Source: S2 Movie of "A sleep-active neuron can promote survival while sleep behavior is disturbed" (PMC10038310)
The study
The authors change the activity of one sleep-active neuron, RIS, in Caenorhabditis elegans by expressing mutant ion channels in it, and measure sleep behaviour, neuronal activity and survival in larvae arrested at the first stage (L1) by starvation.

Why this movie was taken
It is the sample recording for one strain in a set covering different RIS manipulations. This strain, RIS::egl-23gf(weak), expresses a leaky potassium channel, EGL-23(L229N), in RIS, designed to inactivate it mildly. One larva, about 48 h into starvation, is kept in an agarose microchamber (110 x 110 x 10 µm). Left: GCaMP6s fluorescence from all neurons (grey, brighter when calcium is higher). Right, when shown: plots against time in hours of neuronal activity (top; head neurons measured as one combined signal) and head speed in µm/s (bottom). RIS is not marked separately. The recording lasts 3 h, imaged at 0.1 Hz according to the methods; 1 min of imaging plays in 1 s. No scale bar is visible.

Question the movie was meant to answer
How do overall neuronal activity and movement vary over time in this larva, and are they related?

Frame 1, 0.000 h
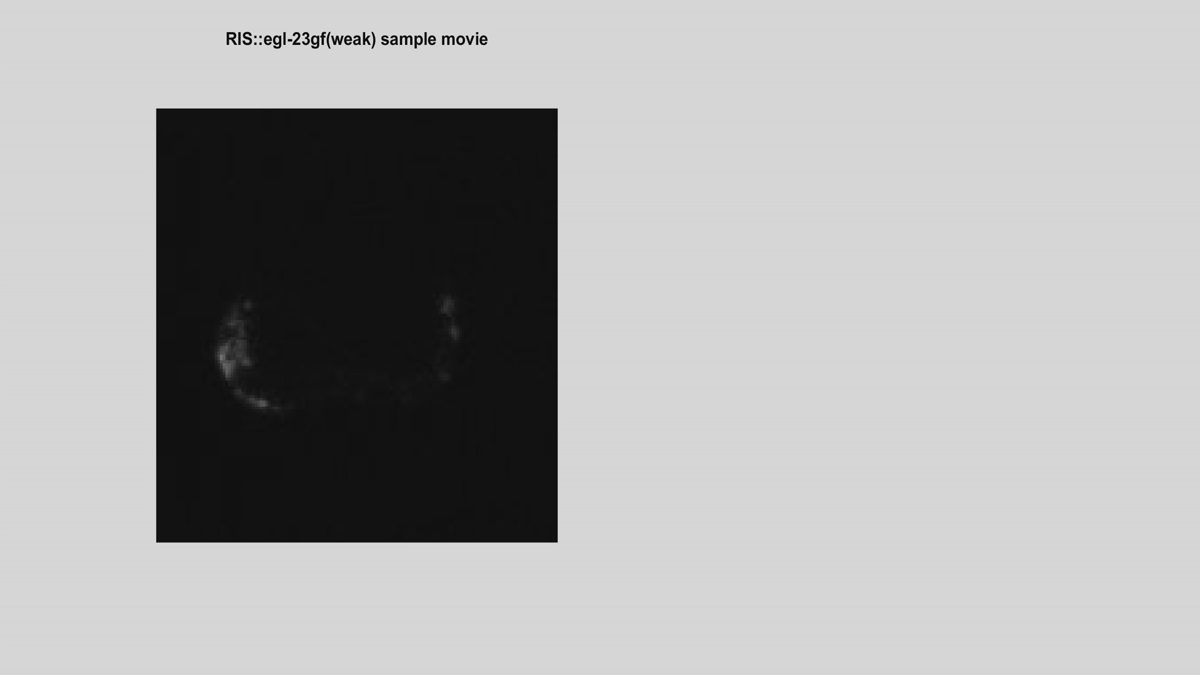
The nervous system of a starved, first-stage larva is being filmed through GCaMP6s, which brightens as neuronal calcium rises. The larva lies in a U. The dense, brighter cluster at one end is most likely the head ganglia around the nerve ring, trailing into a chain of cells that is probably the retrovesicular ganglion and anterior ventral cord. The smaller, dimmer group at the other end would be the tail ganglia, and the midbody is barely visible. Head brightness reflects the number of packed neurons as well as their calcium.

In other work, food deprivation arrests L1 development, and arrested larvae alternate between wakefulness and sleep. RIS, a single GABAergic and peptidergic head interneuron, depolarizes at sleep onset and, largely through FLP-11 neuropeptides, dampens activity across the nervous system and stops movement. Here RIS carries a leaky potassium channel, whose outward current should hold it nearer rest and mildly weaken this brake. The recording asks whether the remaining neurons still fall quiet together, and whether the larva then stops moving.

Calcium is unevenly distributed now, with a few bright spots in the head and anterior cord. One frame gives neither a baseline nor a speed, so I cannot yet call this larva awake or asleep, and RIS itself cannot be picked out.

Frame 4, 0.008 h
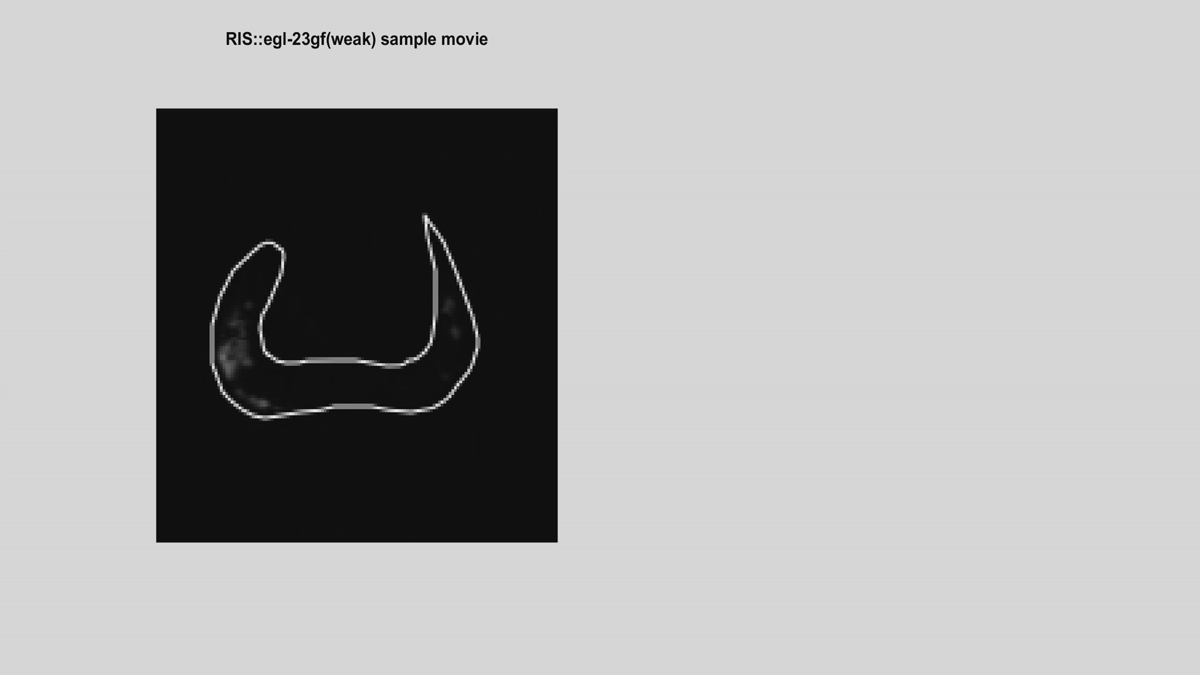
The larva shows no new behaviour, because this is the opening image held while an outline is added: its head, anterior cord and tail neurons are in exactly the same places. The half minute in the label therefore says nothing about whether the larva was still, and nothing about sleep.

The traced body supports the earlier orientation: the dense ganglia lie behind a blunt head with a largely dark nose, and the sparse group lies in front of a tapering tail. This fits the worm's anatomy, with most neuronal cell bodies packed around the nerve ring, a smaller set in the tail ganglia, and ventral cord motor neurons strung thinly between.

GCaMP6s looks dimmer in head and tail alike, but the background darkens with it, as expected if the bright outline altered the display scaling, so this is not calcium falling or RIS silencing the network.

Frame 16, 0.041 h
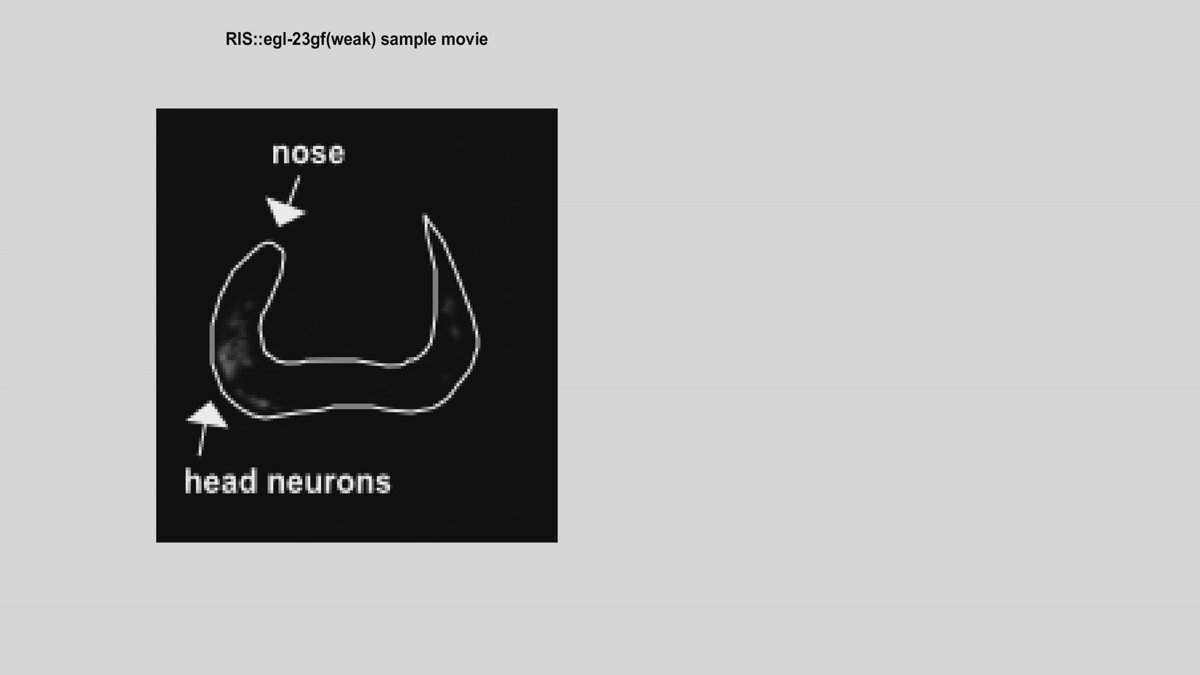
The larva shows no change: body bend and head, cord and tail neurons are still identical while labels are added, so this remains the opening image held for annotation. The labelled times here don't measure elapsed behaviour, and these frames give no evidence of quiescence.

The authors' labels do confirm the anatomy: the blunt end is the nose, and the dense cluster behind it contains the head neurons whose GCaMP6s is pooled for the activity measure. Pooling suits a question about brain state, because it follows calcium shared across many neurons, while cells changing in opposite directions partly cancel. In other work RIS activates as most neurons quieten at sleep onset, so its own calcium rise would be a small contribution hidden within a falling total. Any effect of the leaky channel will therefore have to be inferred from the rest of the network and from movement.

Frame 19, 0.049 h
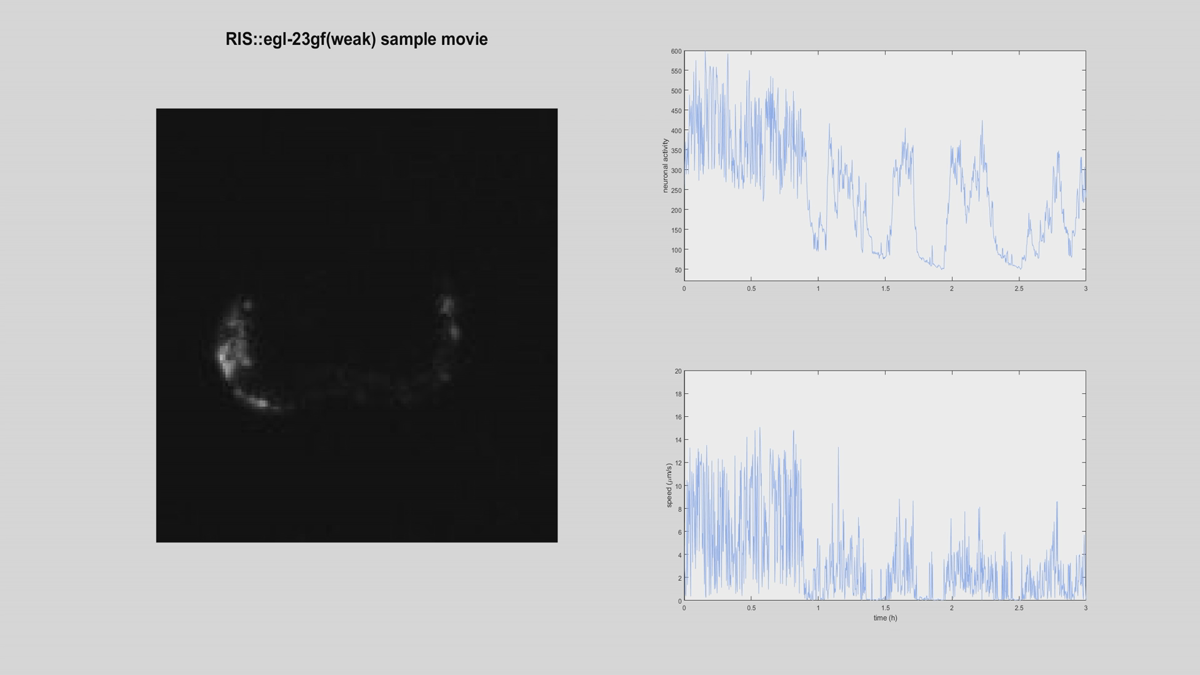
The larva itself hasn't visibly changed: head, cord and tail neurons keep their positions, and their GCaMP6s returns to its opening brightness once the outline is gone, supporting display scaling over a calcium fall. The recording starts here.

The traces, already drawn for all 3 h, show the nervous system switching between two states. Head-neuron activity stays high for about 0.9 h (roughly 220-600) while the head reaches 10-15 µm/s. Activity then collapses within minutes, and troughs near 1.0, 1.4-1.5, 1.75-1.95, 2.35-2.5 and 2.9 h coincide with much lower speed, near zero for most of the three long ones but broken by bursts in the first. Each trough reverses, with activity and movement returning, although mostly more weakly than before; recovery argues against bleaching alone.

These shared, reversible silences look like sleep bouts, so mild RIS inactivation has not abolished them here. Residual RIS output may suffice, or other sleep-promoting neurons may contribute. Without RIS's own signal, neither can be shown, and reduced movement feedback could itself lower activity.

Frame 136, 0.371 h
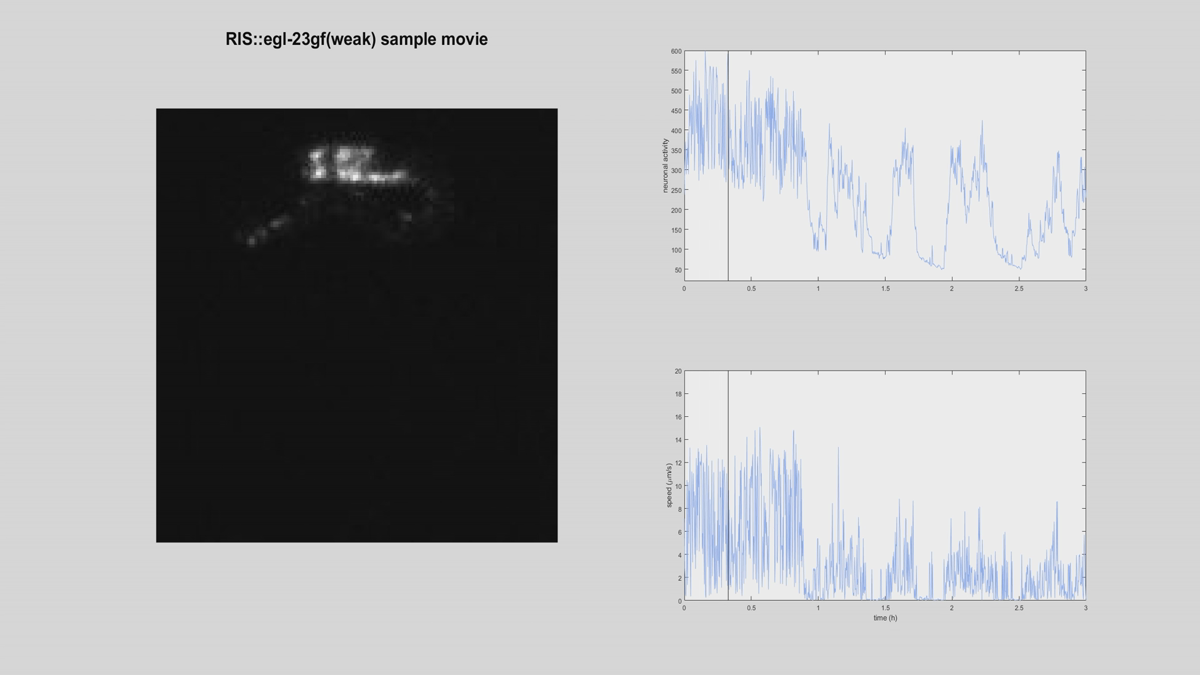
The larva is awake and exploring its chamber: between sampled moments its head travels up one side, crosses to the other, returns, and finally folds back beside its own body. The chain I took for retrovesicular ganglion and anterior cord lies on the inside of this hairpin, so the bend is probably ventral. It may be an omega-like turn, though the chamber walls could also force it.

The head neurons stay bright in every posture, and the cursor, now near 0.32 h, lies within the high-activity stretch. Their pooled GCaMP6s stays well above the later troughs while speed repeatedly drops close to zero and rebounds. So brief pauses don't silence the network, and activity and speed are coupled more clearly as states than moment by moment. These pauses are too short to exclude lost movement feedback as a cause of the longer silences.

Sustained wakefulness is compatible with weakened RIS, but also with an ordinary waking period in a starved larva.

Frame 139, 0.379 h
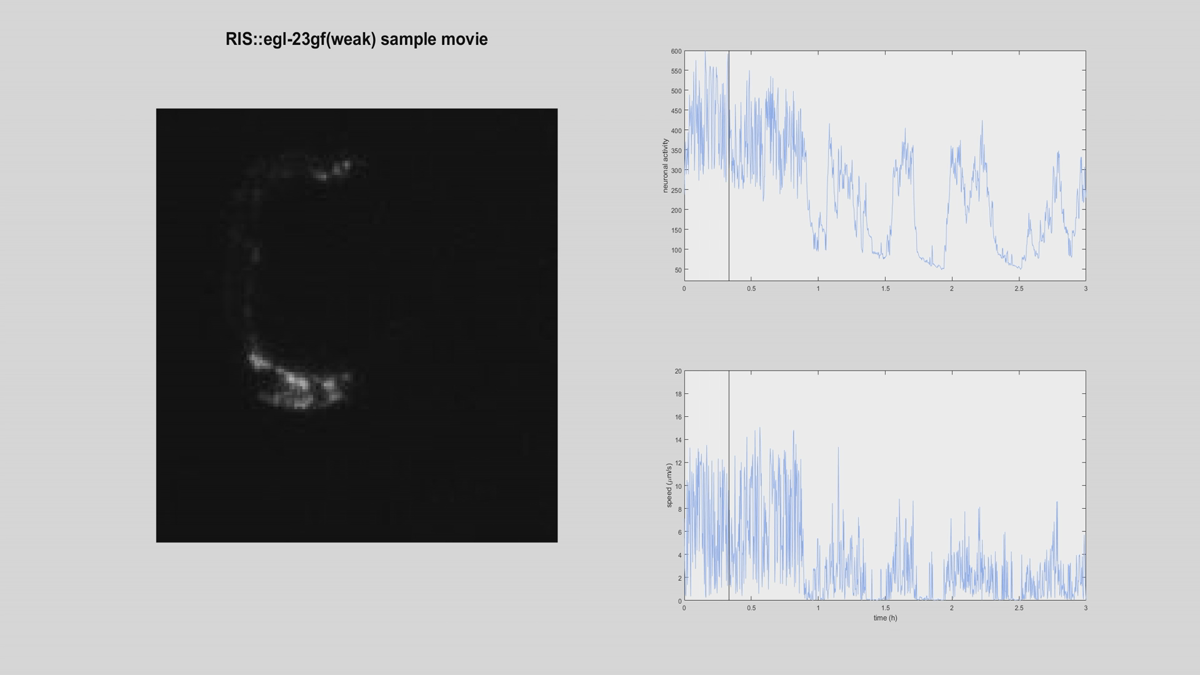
The larva is still awake and has crawled out of its hairpin. In about half a minute, the head neurons have gone from one side of the chamber to the other, and the body follows in an open C, with the tail ganglia near the head's former place. Forward crawling from the bend along the wall best explains this, and fits the earlier omega-like turn, although the path itself wasn't sampled.

Faint, spaced cells, probably ventral cord motor neurons, now continue the retrovesicular chain along the inside of the curve, supporting a ventral bend that the walls may help impose.

Head GCaMP6s is clearly dimmer, and the activity trace drops steeply from a peak at the cursor, near 0.33 h. This may reflect motor circuits changing state, since reversal and forward neurons differ in activity in other work, but head orientation or focus could contribute. Pooled activity remains well above the later troughs, so this is a waking fluctuation, not evidence of RIS-driven silencing.

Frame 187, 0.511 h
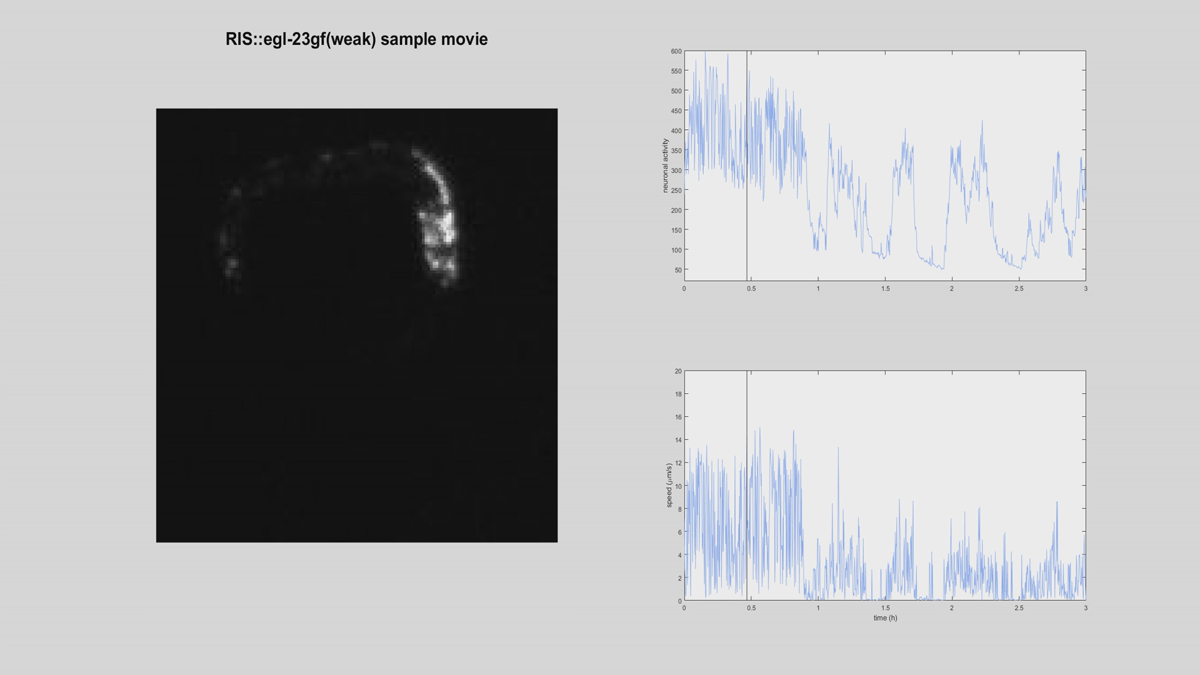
The larva stays awake, changing direction repeatedly while its head neurons remain active. It takes up almost the same U at two moments about 80 s apart, but this is not a pause: in between it withdraws its head along the wall, bends it away and pushes forward again. Later its head curls tightly back beside the neck and stays there for about 20 s, after which the larva sets off around the walls with its body following.

The retrovesicular chain lies along the outer side of the neck bend in the U and in the tight curl, whereas it lay on the inner side of the earlier C. The larva therefore curves dorsally as well as ventrally, which weakens my omega-turn reading and favours head steering combined with wall contact.

Pooled calcium sags to roughly 250-350 for several minutes around 0.37-0.45 h, while the head tends to move less far between images, and both then recover. So wakefulness itself varies in vigour, but this dip stays well above the later troughs. By the cursor, near 0.47 h, head and anterior cord are bright again. Nothing here reveals whether RIS is weakened.

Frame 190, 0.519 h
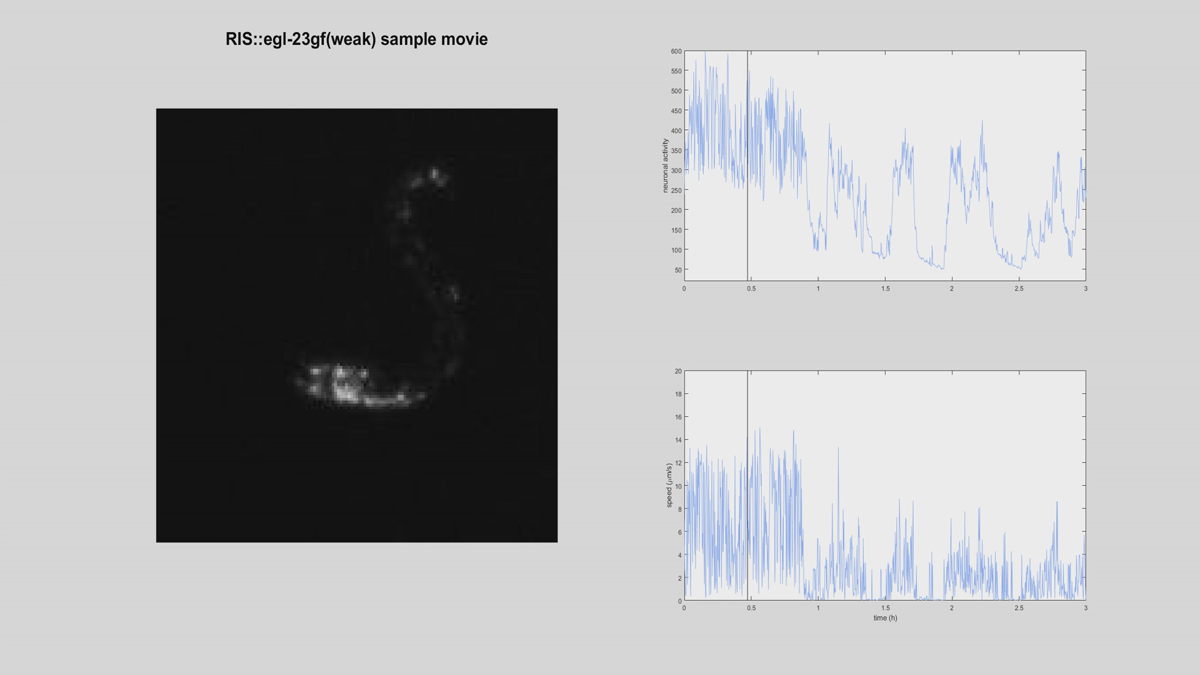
The larva is still awake and has probably crawled forward: within about half a minute or less, its head rounds the end of the wall and heads back across the chamber, while its tail arrives near the former position of the neck. A tail that takes up the head's old track fits forward travel better than reversal or passive drift.

The retrovesicular chain stays on the outer side of the neck curve, so the front remains bent dorsally. The rear, previously part of the same dorsal arc, now bends ventrally. Opposing bends along one body suggest active undulation rather than wall-following alone. In other work, arrested L1 larvae produce such bends with only the embryonic DA, DB and DD motor neurons.

Head and anterior cord GCaMP6s is dimmer, as in the forward crawl near 0.33 h. Lower reversal-circuit activity could explain both, though a changed head orientation or focus could too. The pooled trace remains in its high waking range, giving no sign of network-wide silencing.

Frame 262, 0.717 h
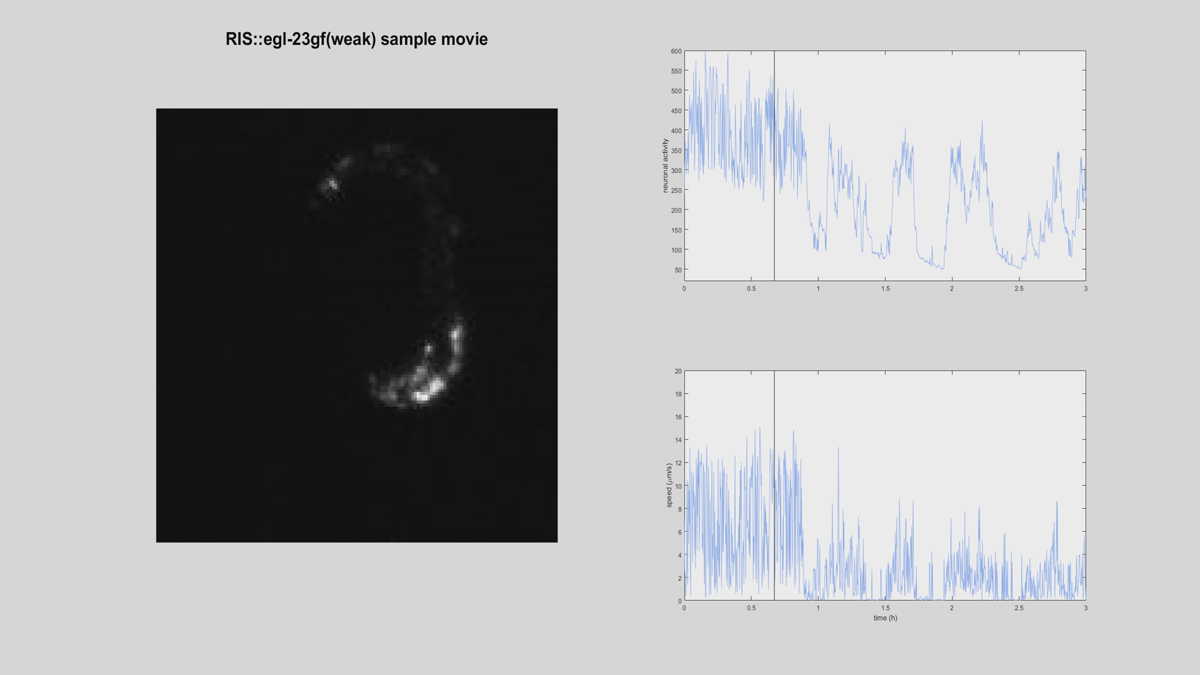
The larva remains awake for these 12 minutes, mixing laps of the chamber edge with frequent reorientations in both directions. Tight head curls, folds of the body and S-shapes punctuate the laps, and the direction of circling switches repeatedly. Toward the end the larva changes tactic: for about two minutes its head is repeatedly found at one corner, advancing down the wall and withdrawing, while its tail folds and unfolds behind it. Matching postures in this interval are therefore returns, not sustained pauses.

The retrovesicular chain lies on the outer side of the bend in one direction of circling and on the inner side in the other. The larva therefore probably keeps lying on the same side, and wall-following largely determines whether it bends dorsally or ventrally.

Head GCaMP6s is at its steadiest and brightest during this corner shuttling, at roughly 400-500, although the head moves less far between images than during the laps. That weakens my link between forward crawling and dimming, and shows that within wakefulness high calcium does not require fast travel. The trace near 0.67 h is still high, with no gradual decline ahead of the collapse near 0.9 h, so quiescence seems to begin as an abrupt switch.

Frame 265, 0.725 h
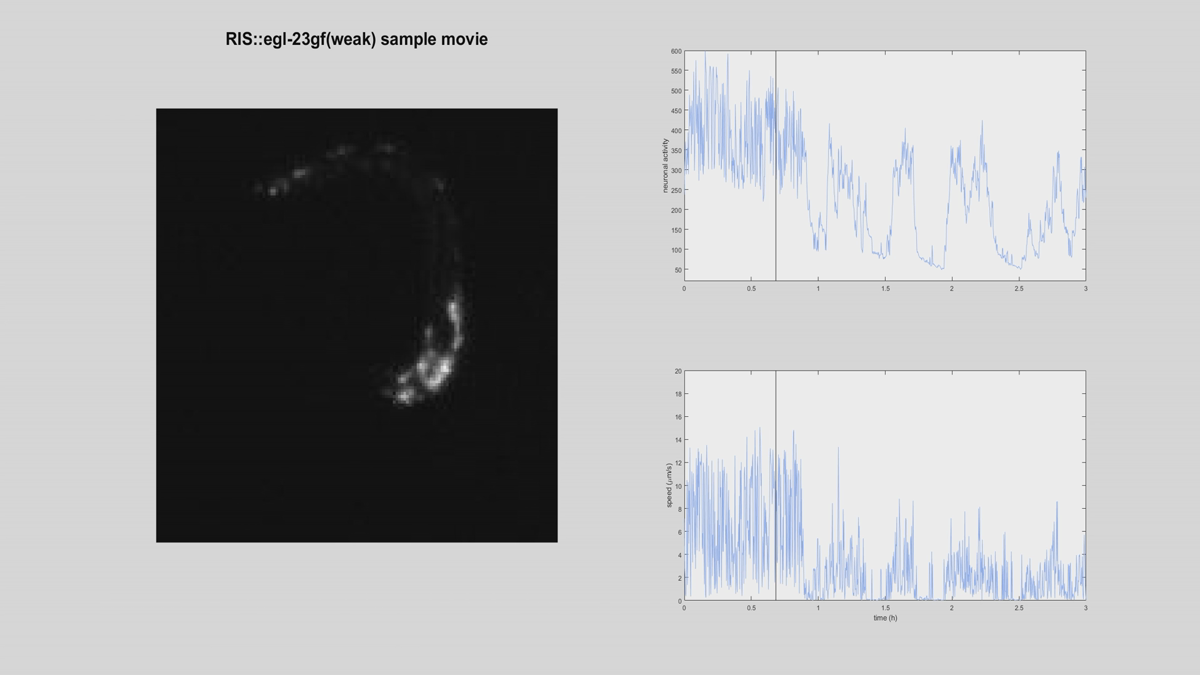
The larva is awake and reorients fast. Within about half a minute, its head leaves one corner and appears in a tight hairpin at the opposite end of the wall where its tail lay, then is back near its starting place. In the hairpin, the retrovesicular chain lies on the inner side, so the bend is probably ventral. On return, the chain is again on the outer side of a dorsal arc. The larva therefore seems to stay on the same flank.

Crawling forward out of the hairpin best explains the return: the head points back the way it came, and by the next view the tail has been drawn to the far end of the wall, where the fold was. How the larva entered the fold was not sampled; a reversal followed by a ventral bend is a possibility. At head speeds above 10 µm/s, as in the trace here, such an excursion fits easily between views.

Head GCaMP6s stays bright, and the trace at the cursor, near 0.68 h, remains in the waking range, with no sign of RIS-driven silencing.

